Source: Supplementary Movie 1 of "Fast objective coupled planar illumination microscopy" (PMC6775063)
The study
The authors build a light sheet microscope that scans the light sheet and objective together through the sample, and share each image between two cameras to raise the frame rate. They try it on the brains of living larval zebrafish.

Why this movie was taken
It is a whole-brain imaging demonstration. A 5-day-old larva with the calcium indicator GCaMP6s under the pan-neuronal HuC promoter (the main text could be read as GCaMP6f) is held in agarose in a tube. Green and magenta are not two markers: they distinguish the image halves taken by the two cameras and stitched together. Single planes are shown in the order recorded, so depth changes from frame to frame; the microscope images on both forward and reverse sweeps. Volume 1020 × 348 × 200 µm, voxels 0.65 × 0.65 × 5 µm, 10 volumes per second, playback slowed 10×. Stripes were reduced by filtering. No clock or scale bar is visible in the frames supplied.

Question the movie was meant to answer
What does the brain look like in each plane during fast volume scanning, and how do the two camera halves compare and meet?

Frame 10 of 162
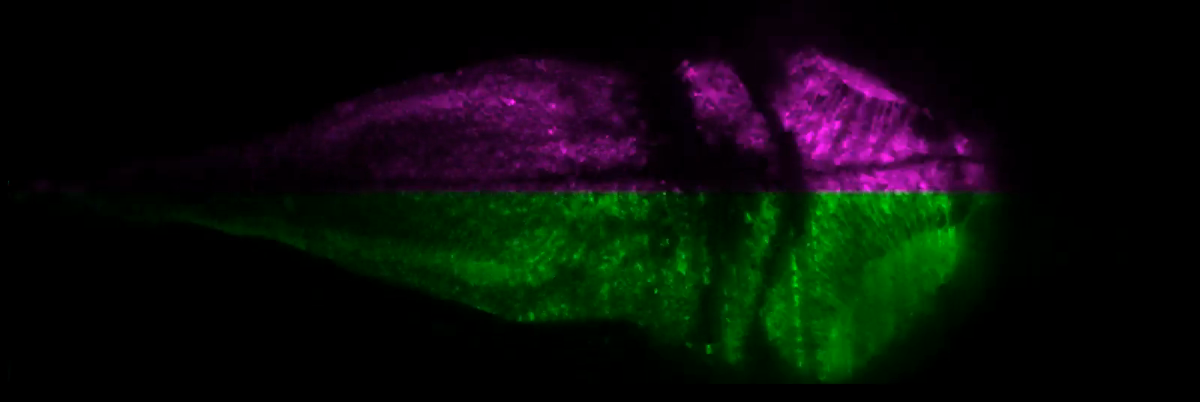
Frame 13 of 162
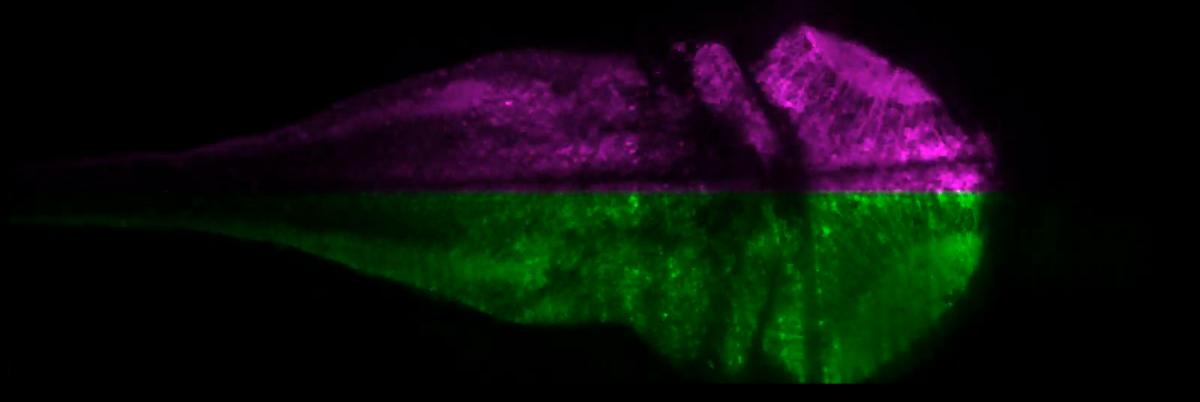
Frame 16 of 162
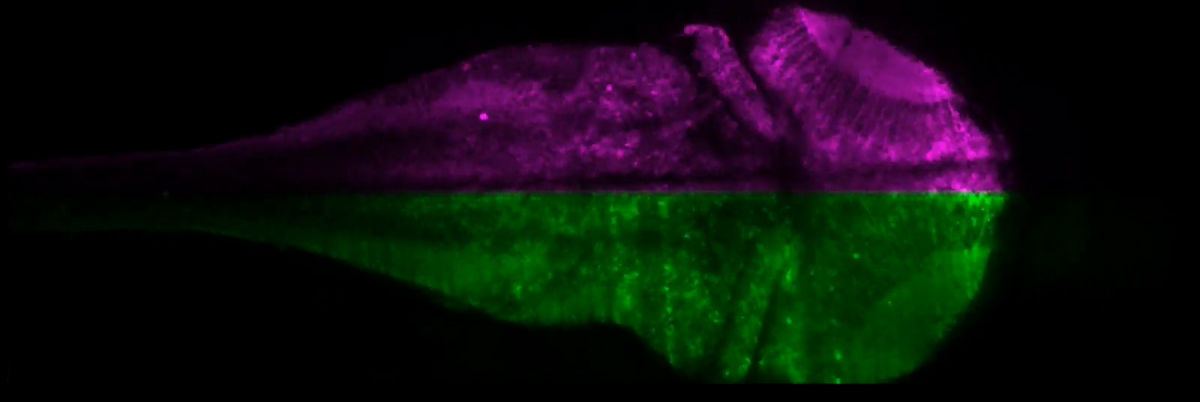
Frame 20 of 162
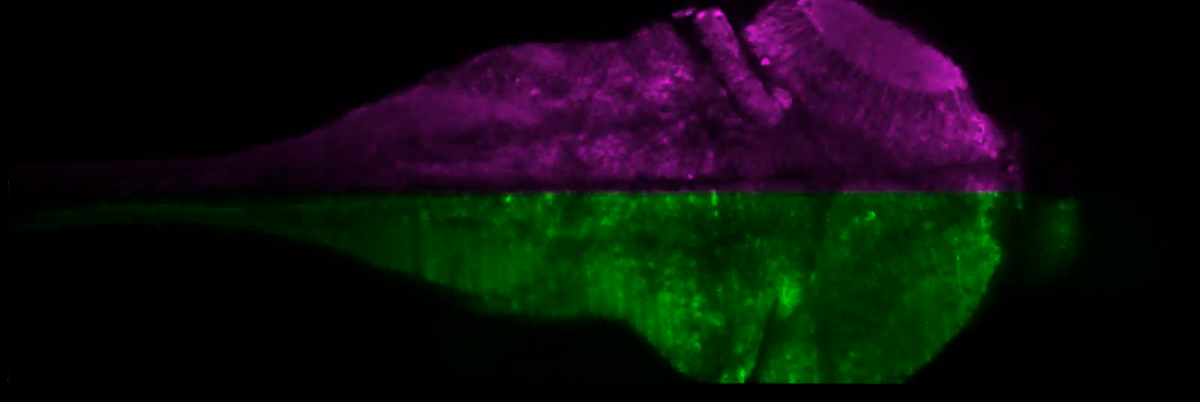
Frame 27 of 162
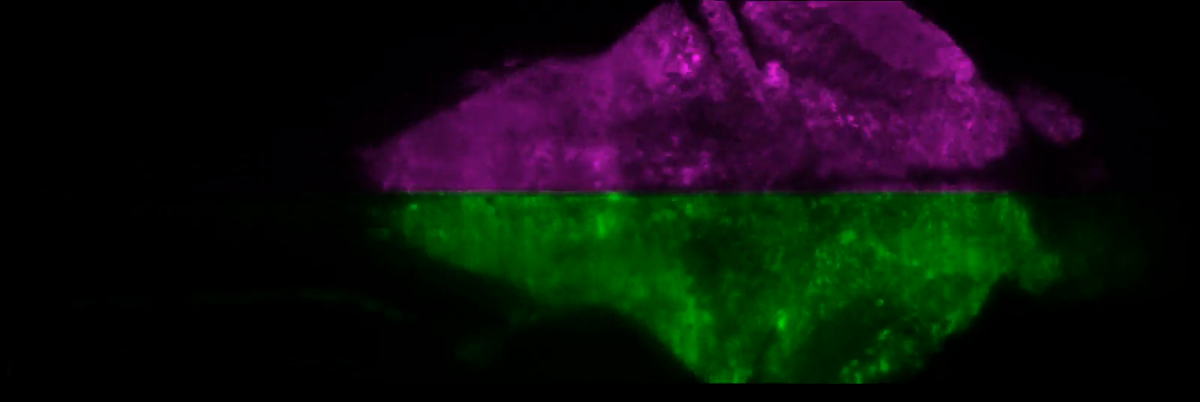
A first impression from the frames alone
Retinal input layer brightens within 0.4 s, possibly because the scanning laser lights the eye at each deep turn. From my notes, which compared matched planes: the tectal neuropil rises by about 12-15% on average over 0.3 s on both sides, while the adjacent cell layer, hindbrain and telencephalon stay within about 1%. A drift in laser power or a depth slip should also affect neighbouring tissue. Established: retinal axons end in this neuropil, and GCaMP6s summates over hundreds of milliseconds. Inference: the larva sees the light sheet, and the microscope delivers a repeating stimulus, strongest when the sheet strikes the eye at the deepest planes (about frames 40-43 and 120-123). If so, the rise should follow those passes. Spontaneous activity or a response to recording onset remains possible.

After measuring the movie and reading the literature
Both visual pathways brighten during a fast scan
In one larval zebrafish, places where the eyes' nerve fibres appear to end brighten by about 8-11 per cent over 0.2 seconds on both sides of the brain while most other tissue stays flat, as if the fish is seeing light, possibly that of the microscope.

Untested first: this file holds one fish, one event and 0.4 s. It cannot show what causes the rise, because laser onset is not marked and there is no masked-eye or calcium-insensitive control.

Retinal axons cross the midline and end in the opposite tectal neuropil and in small arborization fields along the optic tract (established knowledge). The movie shows four sweeps through one GCaMP6s brain. Each plane recurs in the same direction 0.2 s later, so it can be compared with itself.

What is seen: when responsive tissue is chosen from one pair of sweeps and measured in the other, the two largest volumes, one left and one right, both rise by 8-11%. The green side rises in 37 of 37 planes, the magenta side in 27 of 29 or 28 of 30; the exceptions are dorsal. The neighbouring cell layer and hindbrain change by under 1% on average. The largest falling volumes do not hold up. So the first reader's observation is confirmed, with a correction: part of the neuropil responds, and whole-neuropil polygons give 6.5-7.4%, not 12-15%.

The rise is not confined to tectum. Both columns run down into compact spots that resemble pretectal arborization fields and optic tract, though I did not register an atlas. Image shift, depth slip and column-wide stripes do not explain this. Heartbeat, which the paper documents, has a suitable period, but local shift is below 0.1 pixel. I infer activity in both retinal pathways.

Why is less certain. The deepest planes show a dark band across both halves, plausibly the shadow of an eye. The rise is slower across the first deep turn than after it in 39 of 49 plane-sides, but dorsal green planes show no difference, and forward/reverse mismatch weakens adjacent-sweep timing. A steady repeating flash would cancel in a 0.2 s comparison, so a net rise implies a beginning, a build-up or a separate event. Laser onset, first eye crossing, an eye movement and outside light all remain. A response locked to every deep turn is not supported over a single onset.

In the passages and figures I opened, the paper uses this recording as a demonstration only. That blue sheets stimulate larvae is stated elsewhere, and others mask the eyes. This is a new case of a known concern, with a clear bilateral map. The deciding test is a longer raw recording, laser onset marked, with and without an eye mask.

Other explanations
1. Laser onset or scatter in every plane rather than the eye crossing. For: gives a net rise and an early delay. Against: nothing specific; not separable here. About 35%.
2. Saccade, room light or spontaneous event. For: could drive both retinal pathways; no eye or ambient record. Against: must coincide with a 0.4 s clip. About 30%.
3. Heartbeat movement or blood flow (paper reports 1.8-2.5 Hz artefacts; half-period close to 0.2 s). For: low in sweeps 1-2, high in 3-4 fits half a cycle. Against: local shifts at most 0.08 px, smooth neuropil rises about 10% without plus/minus edges. Vascular absorption not excluded. About 7%.
4. Dynamic stripe, laser drift, de-striping filter. Against: same-column medial tissue mostly 0-3%, hindbrain flat. Raw data not available. About 4%.
5. Depth mismatch. Against: same-direction comparison, slip about 0.01 plane. It does affect adjacent-sweep timing (cell-layer changes up to 8%). Under 2% for the rise.

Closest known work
Nearest: PMC3620503 (passages read). States that 488 nm light-sheet illumination is itself a visual stimulation, treats it as time-invariant because scanning exceeds 200 Hz, expects habituation, saw no systematic change. Left as new: a bilateral rise mapped along the apparent retinal pathway within 0.4 s in a scan whose same-direction planes recur every 0.2 s.
PMC13541626 (passages read): masks the eyes to minimise unintended stimulation, gives UV 13 s after the sheet starts, finds a roughly 200 ms sequence, lateral tectum first. Same structure and timescale; deliberate stimulus.
PMC4548223 (passages read): light and dark flashes raise calcium in tectal neuropil. Deliberate stimulus.
PMC8154985 (passages read): arborization-field responses; beams usually kept off the eyes.
PMC9139036 (passages read): infrared sheet used to avoid visual perturbation.
PMC11304984 and PMC13016137 (passages read): eye occlusion and visual responses in light-sheet imaging.
PMC7694941 (search result only).

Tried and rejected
Shift, slip, random-patch null, same-column and falling-volume controls did not explain the rise. Results against the reading: magenta dorsal neuropil flat; 10 of 49 plane-sides rise no slower before than after the turn; two-pulse model not better; entry side unresolved; medial spots close to their controls in places. Movie 2: first run out of memory, second uninformative for tectum.

